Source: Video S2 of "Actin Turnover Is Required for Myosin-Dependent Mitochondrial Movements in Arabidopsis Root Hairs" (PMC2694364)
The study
The authors film mitochondria and the actin cytoskeleton in living root hairs of Arabidopsis thaliana seedlings and use drugs acting on actin, myosin and microtubules to ask what controls how mitochondria move and where they sit.

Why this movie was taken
It is part of the simultaneous two-colour imaging of an untreated root hair, with no drug added. The seedling stably expresses GFP-FABD2, which labels actin filaments (green); mitochondria are stained with MitoTracker Red CMXRos (red); yellow is where the two signals overlap in the image. Single panel, spinning disc confocal microscopy, 40 frames, one every 1.317 s, 52.68 s in total, played at 10 frames per second. No clock or scale bar is visible in the frames supplied. It is not stated whether each frame is a single plane or a projection, whether this hair is still growing, which part of it is shown, or which end of the image is nearer the tip.

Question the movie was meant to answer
How do the mitochondria behave over time, and how do their positions and any movements relate to the actin filaments and to any changes in those filaments?

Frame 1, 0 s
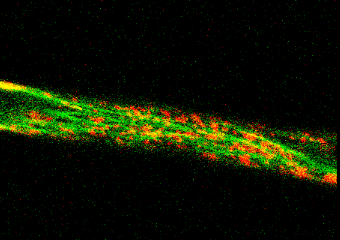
A root hair is a single tubular epidermal cell whose cytoplasm streams along its length, usually as a thin layer and strands around a large vacuole. In plant cells generally, class XI myosins power organelle movement along actin bundles, while finer, faster-turning-over filaments may hold or hinder organelles; microtubules are thought to matter less for transport. Here GFP-FABD2 reports filamentous actin, and MitoTracker marks mitochondria, whose uptake of the dye depends on membrane potential, so they are probably energised. With no drug present, the movie asks whether mitochondria travel along the actin tracks, pause on them, or shift when the tracks themselves rearrange.

At the start, this stretch of hair, with no tip in view, has actin gathered into roughly lengthwise bundles, some running obliquely across the cell. At one end strong bundles follow both flanks around a dimmer interior, probably vacuole; toward the other, bundles curve obliquely across to one flank, the outermost from near the opposite margin. Mitochondria are numerous and spread along the whole stretch, singly or in clusters too crowded to separate. Many overlap or line up with bundles, but others lie at the cell margin with little actin signal beside them. Overlap at this resolution shows proximity, not attachment, and one frame cannot reveal which mitochondria are moving.

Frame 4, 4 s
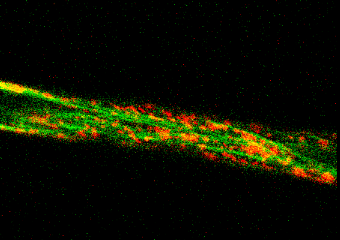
Neighbouring mitochondria in this hair are already behaving differently: some are held while others shift along the cell. Several at the cell margins barely move for the whole 4 s, as do the clusters beside the curved bundle where it reaches one flank. Close to one of these stationary marginal groups, a compact cluster spreads into smaller spots, the nearest of them displaced toward the end with actin on both flanks. In mid-cell, the overlapping mitochondria on a lengthwise bundle seem to advance the opposite way, though crowding makes identities uncertain.

The main actin bundles keep their overall course, so wholesale track movement does not explain these differences. Myosin hauling along bundles, with tethering or trapping elsewhere, would probably fit, but streaming could also carry some mitochondria. A thin actin bundle near the stationary margin becomes clearer by 3–4 s, but the GFP-FABD2 signal fades across the whole hair over the same frames, so a lower haze could reveal it without any local bundling.

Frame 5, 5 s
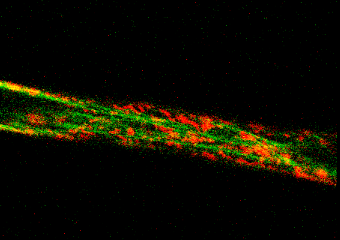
Mitochondria near one margin, about halfway along this stretch, draw together while others close by stay put. At 4 s a loose group lay beside an actin-overlapping patch. The loose group holds its place, and the patch backs toward it, toward the actin-flanked end, leaving a lengthwise streak of mitochondria that ends beside a compact cluster. The step is only 1–2 µm if the hair is about 10 µm wide, as Arabidopsis root hairs often are. In mid-cell, the bundle-associated clusters again edge the other way, toward the curved-bundle end, modestly strengthening the earlier impression of directed movement in opposite senses.

Mitochondria at the opposite margin and just along the near one hardly shift, so the whole cell has not drifted. The main bundles also keep their course, which fits mitochondria moving relative to stable tracks, by myosin or in streaming cytoplasm. The patch looks less overlapped by actin than before, but GFP-FABD2 drops by about a quarter throughout the hair in this one interval, so that is mostly an imaging change and not release from a bundle.

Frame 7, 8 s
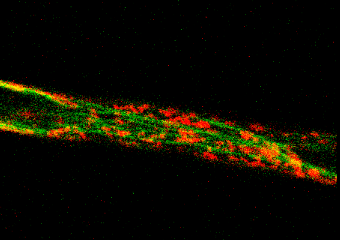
Mitochondria in this hair are moving in both directions at once, which a single one-way stream would not produce. In mid-cell, trailing bundle-associated mitochondria close up on a leading group that hardly moves, leaving a compact cluster by 8 s. Others on the curved bundle shift toward its flank. Against them, a cluster on that flank edges back, and a spot near the opposite end of the crowded region, still at 7 s, has apparently stepped toward the actin-flanked end by 8 s.

Along one flank bundle at that end, mitochondria gather where it leaves the margin, probably arriving along it, though focus could contribute. A marginal cluster on the other flank stays fixed.

Actin rearranges at the bend: two arcs that reached the flank separately at 4 s now form one thicker curved bundle, by bundling or a shift in the plane imaged. Lengthwise bundles elsewhere largely keep their course. Myosins working on bundles of opposite polarity would explain two-way traffic, but opposed streaming lanes would too. Clusters forming behind slow leaders suggest local holding, perhaps by tethering or crowding; the tether itself is not visible.

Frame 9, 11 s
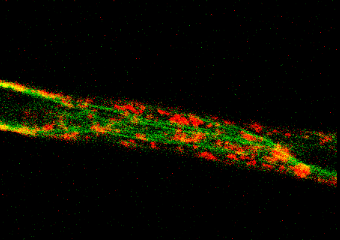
Mitochondria are converging from opposite directions where the curved bundle meets the flank. By 9 s the outermost flank cluster has moved back and merged with neighbours there, and by 11 s they form one compact, rounded mass. Upstream, the large loose group on the bundle advances toward the same flank and tightens into a second mass, leaving a stretch of bundle between the two almost free of mitochondria.

The bundle keeps its course, so its own displacement does not explain the gathering. Opposed myosin-driven movements or streaming lanes could meet here, with tethering or crowding then probably holding the mitochondria; out-of-focus movement could also contribute to the merging.

Movement also differs between neighbours farther along: a pair near the opposite margin slides toward the actin-flanked end, mostly by 9 s, while the adjacent mid-cell cluster and several marginal mitochondria hardly move. That favours local control over uniform flow, but does not identify a motor or tether.

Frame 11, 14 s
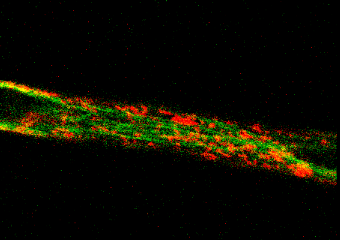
Mitochondrial clusters loosen as well as form, so the gatherings seen by 11 s are partly temporary. On the curved bundle, the upstream mass spreads toward its flank neighbour by 12 s, occupying much of the bare stretch between them, and is strung out along the actin by 14 s. The flank mass stays compact and almost fixed, fitting firmer tethering or a crowded dead end there. The mid-cell cluster also breaks into smaller spots along the lengthwise bundles, as if individual mitochondria resume movement at different times.

Near the actin-flanked end, the trailing edge of a mitochondrial group on one flank bundle withdraws stepwise toward that end. On the opposite side, a small cluster apparently joins mitochondria on the flank bundle by 12 s. Marginal clusters farther along hardly move.

The main bundles keep their course, so intermittent myosin hauling with local holding remains the likelier explanation, although streaming and depth changes could contribute. Fine actin also varies, but its changes cannot be tied to particular releases.

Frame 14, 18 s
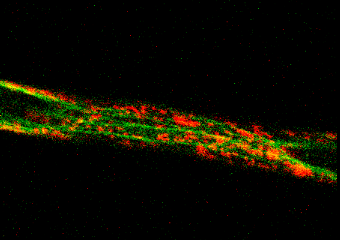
The curved bundle appears to hold mitochondria at a preferred site. The upstream mass that was strung out at 14 s gathers again by 16 s and is compact at 18 s, while the flank mass hardly moves. Repeated loosening and regrouping fits intermittent transport with local retention better than steady streaming, although crowding and depth changes remain possible.

Near one margin, a cluster about halfway along shifts toward the actin-flanked end between 15 and 16 s, then slows. The large cluster on the opposite margin stays put, so the whole cell has not drifted.

Actin opens a second route: a fine strand leaves the curved bundle toward the opposite flank, and its signal rises by about half from 14 to 18 s while GFP-FABD2 in the hair as a whole stays level. Lengthwise mid-cell bundles also sharpen by 18 s. Filaments may be bundling, or strands may be entering focus. Mitochondria lie between and along the sharpened bundles, but the marginal cluster's shift matches no visible displacement of a main bundle. The actin changes therefore cannot yet be assigned a role in starting or stopping movement.

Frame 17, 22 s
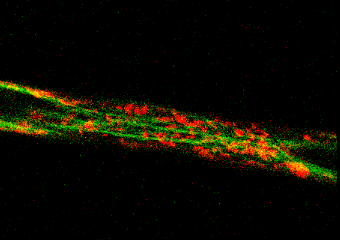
A small mitochondrial group makes the clearest sustained run so far. It separates from a cluster on the flank the curved bundle joins, about halfway along, and by 22 s has moved roughly one hair width toward the actin-flanked end beside a lengthwise bundle. The rest of its parent cluster stays put. If the hair is about 10 µm wide, the speed is around 1.5–2 µm/s, plausible for myosin XI transport or for organelles carried in streaming.

On the opposite margin, a spot apparently advances the other way until 20 s, then nearly stops. Near the actin-flanked end, mitochondria on one flank withdraw stepwise along their bundle, while neighbouring mid-cell ones gather into a tight cluster. The upstream mass on the curved bundle loosens again, but the flank mass holds.

The lengthwise bundle beside the run keeps its course, so this start needs no visible track movement. Actin is less settled where the curved bundle forks: its strands spread apart, and the older feeder from near the opposite margin fades. Local release and capture probably govern the run, but track rearrangement may matter at the fork.

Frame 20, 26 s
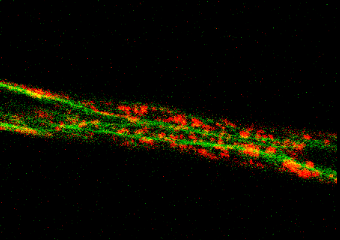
Actin in this hair has been re-routed by 26 s. The curved bundle was fed from near the opposite margin; that feeder has faded to about two-thirds of its 11 s signal. The lengthwise bundle nearer the curved bundle's own flank now runs straight into it, about a quarter stronger since 22 s, while the other mid-cell bundle leads toward the branch to the opposite flank. GFP-FABD2 overall stays level, so filaments have probably sorted into two tracks, though a different plane entering focus could look similar.

Mitochondria appear on the new branch by 24 s, after the actin there strengthened. The upstream mass tightens and edges back from the flank along its re-routed bundle. The flank mass holds and enlarges, probably capturing mitochondria from beyond the imaged stretch.

From one flank of the actin-flanked end, a streak leaves the margin along its bundle by 24 s and is strung into mid-cell by 26 s, toward the curved-bundle end. The group whose run reached one hair width by 22 s continues the opposite way along its margin. The fixed marginal cluster rules out whole-cell drift.

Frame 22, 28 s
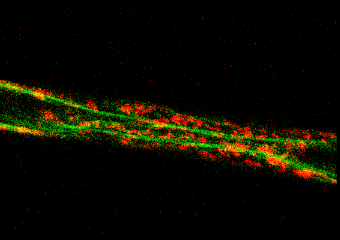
Part of the flank mass now lets go, so the curved bundle's holding site is only partly stable. Its upstream portion backs away from the flank toward the actin-flanked end, farther in the second step than the first, while the outer portion stays put and leaves bare actin between them. The upstream mass shifts the same way and the small group between them also edges back, so this looks like coordinated traffic, averaging around 1–2 µm/s if the hair is about 10 µm wide. Shared streaming, or several myosins working on one bundle, could produce it. Neighbours at both margins hardly move, so drift does not.

In mid-cell, the bundle continuing from the opposite flank sharpens together with its branch by 28 s, and mitochondria along it may have advanced the other way. The curved bundle keeps its course during the release, so its own displacement is not the cause. Even so, the release comes just after the bundle's connections changed by 26 s, and the branch is still strengthening, so actin rearrangement might have helped free these mitochondria; the order alone does not prove it.

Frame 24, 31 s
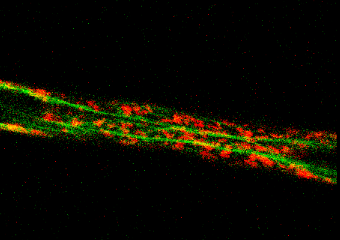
Adjacent bundles in this hair now carry mitochondria in opposite directions. On the lengthwise mid-cell bundle, an actin-overlapping group advances toward the curved-bundle end in two large steps. On the neighbouring bundle that becomes the curved one, the upstream mass continues the other way and breaks up, leaving a separate cluster and a streak along actin that was nearly bare at 30 s. If these are the same mitochondria and the hair is about 10 µm wide, the first group moves at roughly 3–4 µm/s, faster than the run at 22 s. Opposite bundle polarity with myosin hauling would fit, as would narrow opposed streaming lanes.

The portion that left the flank mass appears to edge farther back by 30 s and then nearly stop, while the outer flank mass and clusters at both margins hold. Release here therefore leads to a short hop and another pause.

Both bundles keep their course in mid-cell, but the curved bundle splits near its flank end: from 30 s two strands stand apart there by over 1 µm, and the retained mass lies on the outer one. Unbundling, or a second strand entering focus, could cause this; neither frees the mass.

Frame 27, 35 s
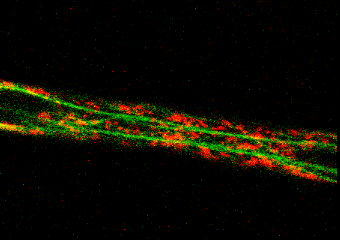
The streak that spread onto the curved bundle by 31 s continues toward the actin-flanked end, apparently until it is caught up in a mid-cell cluster. Its trailing edge has drawn back by 32 s, and by 34 s that actin is largely bare while mitochondria crowd together just ahead, where they remain packed at 35 s. If these are the same mitochondria and the hair is about 10 µm wide, they averaged roughly 2 µm/s. The bundle left behind keeps its course and signal, so the track need not disassemble for its cargo to leave.

The neighbouring lengthwise bundle also clears, as mitochondria gather farther toward the curved-bundle end, again supporting opposed traffic on adjacent tracks, by myosins or streaming lanes.

The flank mass lengthens along the outer strand of the split bundle from 34 s without leaving, so retention there loosens only partly. The two strands are now clearly separate, about 2 µm apart toward the edge of view, which fits strand separation or focus better than filament loss. Marginal clusters largely hold.

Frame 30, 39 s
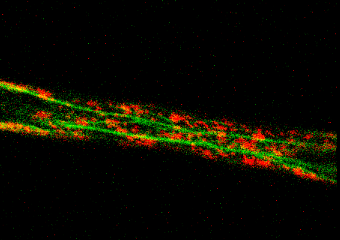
The packed cluster that caught the mitochondria on the curved-bundle track by 35 s now releases part of its load. Mitochondria along that bundle's outer side shift toward the actin-flanked end at every step, leaving continuous actin exposed behind them. If these are the same mitochondria and the hair is about 10 µm wide, they average roughly 1–1.5 µm/s, so the stop was a pause rather than an endpoint.

On the neighbouring lengthwise bundle, an actin-overlapping patch appears to jump toward the curved-bundle end between 38 and 39 s. Each bundle thus repeats its earlier direction, favouring stable polarity with myosin hauling, although persistent streaming lanes would also fit. Some mitochondria between the bundles are harder to follow.

The curved-bundle track sharpens toward the actin-flanked end by 39 s, after movement began. The lengthwise bundle becomes fainter and patchier, and its branch to the opposite flank loses nearly a third of its signal from 36 to 39 s, so the second route is weakening; rearrangement or focus could explain both. The flank mass is compact again, and the opposite marginal cluster stays fixed, so local holding persists.

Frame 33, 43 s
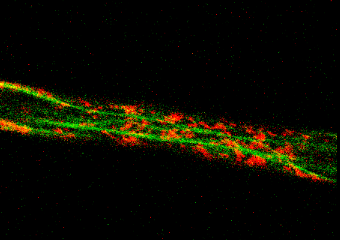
Mitochondria leave the actin-flanked end in sequence along one flank bundle, repeating the outward traffic seen by 26 s. A leading spot and a group behind it both advance toward mid-cell at each step. If identities hold and the hair is about 10 µm wide, they average roughly 1 µm/s. The bundle stays in place beneath them, fitting myosin hauling along a stable track, though a narrow streaming lane remains possible.

On the other flank, mitochondria withdraw toward the actin-flanked end. A cluster between the flanks goes the same way but fades, probably leaving focus. Farther along, the group outside the curved-bundle track edges that way too and becomes compact, while nearby mid-cell mitochondria gather from the opposite direction. Opposing traffic therefore still slows locally, perhaps through crowding or tethering.

The curved bundle sharpens near its flank by 42 s as an oblique strand becomes distinct between it and the other mid-cell track, with mitochondria lying along it. Filaments may be re-linking the two tracks, or the strand may have come into focus. The masses by the flank largely stay, as does the opposite marginal cluster, so clearer actin alone does not trigger release.

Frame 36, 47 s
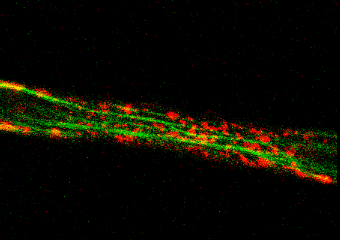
Mitochondria enter from beyond the imaged stretch and join the holding site on the flank. A spot appears on the curved bundle at the edge of view by 46 s and, by 47 s, is a larger compact cluster beside the flank mass. This is more direct evidence for the arrivals inferred at 26 s. Meanwhile, the upstream mass stays packed until 46 s and loosens by 47 s, so capture and release occur close together on one bundle.

In mid-cell, a group barely moves until 45 s, then part of it advances between the lengthwise and curved-bundle tracks toward the curved-bundle end. If identities hold and the hair is about 10 µm wide, it averages roughly 2 µm/s. A delayed start fits local release followed by transport, by myosin or in a streaming lane.

Actin is changing routes again at the fork: the branch to the opposite flank is down to about half its 36 s signal, and the lengthwise track that fed it now bends across toward the curved bundle. Because overall GFP-FABD2 is level, filaments have probably shifted, though focus could contribute. Marginal clusters largely hold, again excluding whole-cell drift.

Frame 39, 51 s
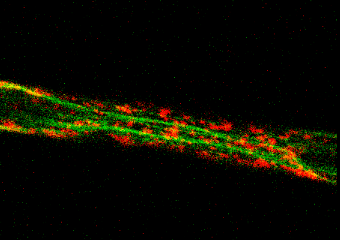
The flank holding site takes in the cluster that entered the view by 47 s. The newcomer moves along the curved bundle in shortening steps and joins the flank mass, leaving nearly bare actin behind. If the hair is about 10 µm wide, it averages only around 1 µm/s, fitting arrest by tethering or crowding. From 50 s, mitochondria also pack along the adjoining strand, the lengthwise track that by 47 s had bent across to the curved bundle, making the two masses nearly continuous by 51 s. Actin re-routing thus came before mitochondria occupied this path.

The cluster on the opposite margin, almost fixed until now, edges toward the actin-flanked end until 50 s, while neighbours farther along gather the other way. Even persistent holding therefore yields, and whole-cell drift cannot explain it. In mid-cell, mitochondria bunch between bundles that keep their course.

Across the movie, stop-and-go traffic runs in opposite, persistent lanes beside bundles whose mid-cell parts are stable but whose connections change. Myosin on bundles of opposite polarity, directly or by driving streaming, fits best. Without drugs, neither motor nor tether is proven.

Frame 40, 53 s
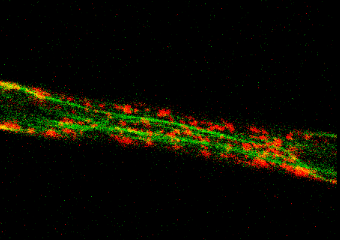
Mitochondria in this hair are still being released and retained side by side as the movie ends. In mid-cell, the cluster bunched between the two tracks at 51 s loosens within one frame interval, leaving smaller groups strung toward the curved-bundle end. This repeats the earlier direction there, although one step cannot establish identities or exclude focus.

At the flank holding site, mitochondria thin along the strand that nearly joined the two masses, while the flank mass stays compact. The link was therefore brief. A small spot also appears on the curved bundle at the edge of view, perhaps another arrival.

The track nearer the opposite margin sharpens as the cluster loosens, while its neighbour becomes patchier; with the two changes in the same interval, neither can be called the cause. Both keep their course, and marginal clusters largely hold. Local release along persistent actin, probably with myosin hauling, still fits best, but streaming remains possible.

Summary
Mitochondria in this untreated root hair make stop-and-go, two-way movements beside an actin network whose mid-cell bundles last but whose connections change. Traffic keeps to lanes throughout: one mid-cell lane runs toward the curved-bundle end, while that beside the lower flank's bundle runs the opposite way and most marginal clusters barely move. Mitochondria gather where the curved bundle meets the flank by 11 s. A marginal group runs at about 1.5–2 µm/s by 22 s if the hair is 10 µm wide. Part of the flank mass leaves at 28 s, and a cluster from beyond the view joins it at 47–51 s.

Actin is re-routed twice. By 26–28 s, strands that crossed at a fork have sorted into two tracks, one to each flank; by 47 s the branch to the opposite flank has halved and its track bends back across. GFP-FABD2 falls by about 40% in the first 8 s, probably an imaging effect, and then stays level, so these later changes are not dimming, though focus could contribute.

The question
The movie answers the question partly. It clearly shows that mitochondria differ in motion, pause, restart and travel both ways. Several groups follow a bundle that stays in place (22, 35 and 43 s), so moving tracks do not explain these runs. Others sit at margins with little visible actin.

Position does follow actin change at the fork. Mitochondria appear on the new branch at 24 s, after it strengthened from 15 s; the upstream mass departs along its re-routed bundle from 26 s; and mitochondria pack the bent track at 50–51 s, after the bend at 45–47 s. These are sequences, not proof of cause, and sharpening at 42 s released few mitochondria.

Motor and tether are untested. In other plant cells, mitochondria and inert tracers move at similar mean speeds, 0.6–1.5 µm/s, suggesting that myosin-driven streaming may carry mitochondria without direct hauling (PMC4591342). Overlap is not attachment, and identities are uncertain at 1.317 s intervals.

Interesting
1. The flank site repeatedly holds mitochondria (11, 26, 39 and 53 s), and part of its load leaves just after actin re-routes at 26 s. It may be a tethering site or a crowded junction. I am fairly sure the site persists, but unsure why or whether the same mitochondria stay. Photoconvert the mass to measure residence, and image the endoplasmic reticulum and plasma membrane alongside it.

2. Opposite lanes last the whole movie, suggesting bundles of opposite polarity, as proposed for other root hairs (PMC3953408). I am confident of the directions, but only moderately of the cause, because streaming lanes would look alike. Make kymographs from faster z-stacks, track inert particles to measure flow, and compare myosin XI mutants.

3. Actin connections switch within about 10–20 s, and mitochondria then occupy the new path. Bundles may slide, zip together or separate, perhaps with bundling proteins such as villins. Confidence in the switching is moderate, since focus could contribute and FABD2 can itself affect actin; confidence in the mechanism is low. Use z-stacks, another actin reporter, varied light dose and villin mutants, and cut one track with a laser to see whether mitochondria change route.

